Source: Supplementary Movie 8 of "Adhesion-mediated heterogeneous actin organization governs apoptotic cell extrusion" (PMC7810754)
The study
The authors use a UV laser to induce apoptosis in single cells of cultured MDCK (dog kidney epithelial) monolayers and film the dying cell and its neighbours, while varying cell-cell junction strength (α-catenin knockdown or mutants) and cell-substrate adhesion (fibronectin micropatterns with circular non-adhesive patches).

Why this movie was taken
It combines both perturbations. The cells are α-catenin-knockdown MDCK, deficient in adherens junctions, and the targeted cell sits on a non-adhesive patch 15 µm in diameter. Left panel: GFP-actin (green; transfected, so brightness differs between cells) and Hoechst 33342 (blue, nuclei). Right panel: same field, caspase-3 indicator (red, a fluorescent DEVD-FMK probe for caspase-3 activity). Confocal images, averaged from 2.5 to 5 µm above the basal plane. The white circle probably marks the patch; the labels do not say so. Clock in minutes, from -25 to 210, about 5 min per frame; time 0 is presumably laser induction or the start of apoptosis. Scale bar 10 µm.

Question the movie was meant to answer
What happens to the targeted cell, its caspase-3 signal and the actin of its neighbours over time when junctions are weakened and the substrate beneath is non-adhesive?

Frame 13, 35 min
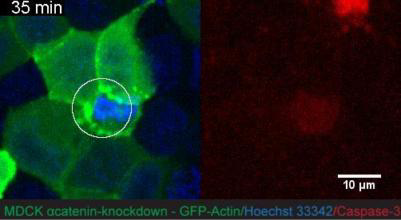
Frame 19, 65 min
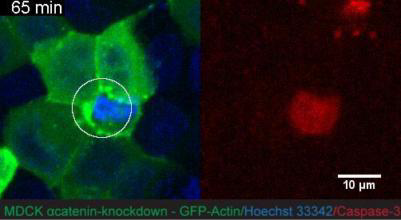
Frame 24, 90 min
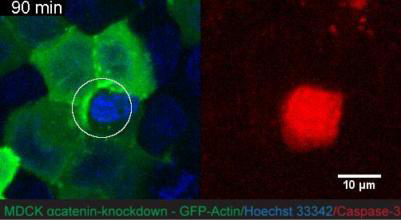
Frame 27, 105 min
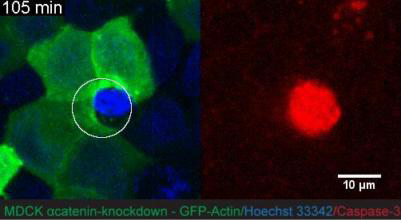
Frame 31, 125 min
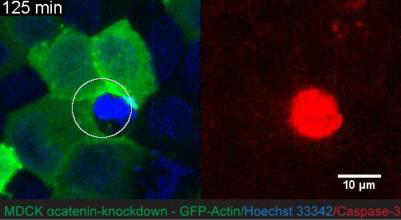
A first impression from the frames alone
The dying cell loses GFP-actin in about 5 min while its caspase-3 probe signal jumps and is retained. Seen: between 85 and 90 min the target's GFP signal collapses from cytoplasm and nucleus, its caspase-positive area widens, and the probe signal steps up instead of falling. Simple leakage would be expected to drain both signals. Established: FMK probes bind covalently, and a damaged membrane also admits dye from the medium. Inference: the step may report membrane permeabilisation (influx of free probe, or probe trapped on insoluble protein) more than a burst of proteolysis. GFP could instead be quenched by acidification or cleared by proteolysis. If so, the probe is reporting two events in one trace, a slow activation phase and a permeability step, and a corpse can lyse inside a sheet without being extruded.

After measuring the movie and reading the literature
Trapped dying cell loses actin tag, keeps dye
One dying kidney cell that was not pushed out of its sheet widened for a single frame and lost at least four fifths of its fluorescent actin within ten minutes, while its caspase dye stayed inside and stopped increasing; a ruptured membrane is the likeliest cause but was not tested.

The tests that would settle this, an impermeant dye and z-stacks, do not exist for this movie, and the two other movies that can speak to it do not repeat it. What follows concerns one whole cell.

The target does lose its actin label. It expresses GFP-actin itself. Its interior signal doubles early in apoptosis, drifts down by a quarter from 50 to 85 min, then falls from 68 to 35 to 13 units at 85, 90 and 95 min: 81% in about ten minutes, not five. Cortex and pointed edges go too, while green elsewhere and its sharpness barely change.

The red half needs correcting. Integrated caspase signal steps 1.56-fold, but the outline widens 40% in that frame and the mean rises only 1.15-fold, within its usual range. Mean red then stays near 190-200 where an exponential trend predicted 274 by 95 min, with few pixels clipped. Later values are clipped. The step is therefore mainly a wider cell, followed by an end to accumulation.

The likeliest reading, about 65%, is secondary necrosis: the membrane opens, soluble GFP-actin leaves and bound probe remains. Rupture and binding are inferred. Movement out of the imaged slab cannot by itself remove green while leaving red in the same outline, but rounding or rising probably contributes to the widening: the red edge blurs and Hoechst dips around then. The same blur weakens a red haze as evidence of leakage. The slow earlier decline points to some proteolysis or dilution as well. Dye influx is neither required nor excluded.

Counts are against generality. Abrupt loss appears in 1 of 3 whole labelled targets: Movie 4's unextruded corpse keeps its GFP for over three hours and Movie 7's fades over about 30 minutes. Movies 1, 3 and 9 cannot test it. In the main movie, a second cell cut by the frame loses green as red jumps, but it moves; two neighbours dying late show no loss. Any role for α-catenin or the patch is untested.

Fig. 7a appears to show this cell with GFP at 85 min and without it at 130 min, unremarked; the passages read mention only raised caspase signal and a stalled area. Secondary necrosis with loss of large molecules is established in other cells. What remains new is this joint trace in one MDCK cell, and a modest caution: probe brightness, used as a stage surrogate, may stop reporting once a cell lyses.

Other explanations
(1) Shape or height change in the 2.5-5 µm slab. For: area step, transient edge blur at 95 min, Hoechst dip, sideways drift. Against: red fills the outline from which GFP vanished, so moving cytoplasm out of the slab would remove both. About 55% as a contributor to the red area jump; about 12% as the whole GFP explanation. 
(2) Proteolysis of GFP-actin. For: slow 28% decline while caspase signal rises; Movie 7 loses signal gradually. Against: sudden acceleration at 85 min; GFP resists proteases (established). About 12% alone. 
(3) Acid quenching of GFP. Against: needs strong acidification, does not explain widening, no recovery for 2 h (GFP 7-20). About 6%. 
(4) Caspase burst at 90 min. Against: mean red on or below trend, then flat. About 5% for the step. 
(5) Bleaching, global focus, scaling: excluded by steady neighbours.

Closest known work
Nearest opened: PMC8720079 (passages), apoptosis-driven secondary necrosis in L929 cells, with dextran influx aided by GSDME and efflux independent of it. Same: caspase-activated cells lose large molecules. Differs: isolated fibroblasts, gradual process, no epithelium or FMK probe trace. 
PMC10657445 (opened, passages): NINJ1 and GSDME in secondary necrosis; swelling triggers NINJ1 oligomerisation in other necrotic deaths. Differs: population assays in fibroblasts. 
PMC12697764 (opened, one short passage): secondary necrosis without GSDME. 
Search openings only: PMC6294780, PMC5682879, PMC10611922 (pyroptosis; swelling and lysis timing, protein release with organelles retained); PMC7884686 (GSDME in renal tubular cells). 
Left as new: only the joint trace, GFP loss with retained FMK probe, in one unextruded MDCK cell.

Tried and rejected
Global focus, bleaching and scaling: rejected. 'Green belongs to neighbours': rejected, green fills the target's outline. Step in mean red: not found. Red haze as proof of leakage: withdrawn, since the edge blurs in the same frame. First fixed-threshold red measurement included the scale bar and was replaced. Late-dying neighbours as repeats: GFP rises (top left 86 to 136-160) with weak caspase, no lysis before the end. Movie 9 as a test: target unlabelled. Searches for retained-corpse lysis in epithelia: no direct match.

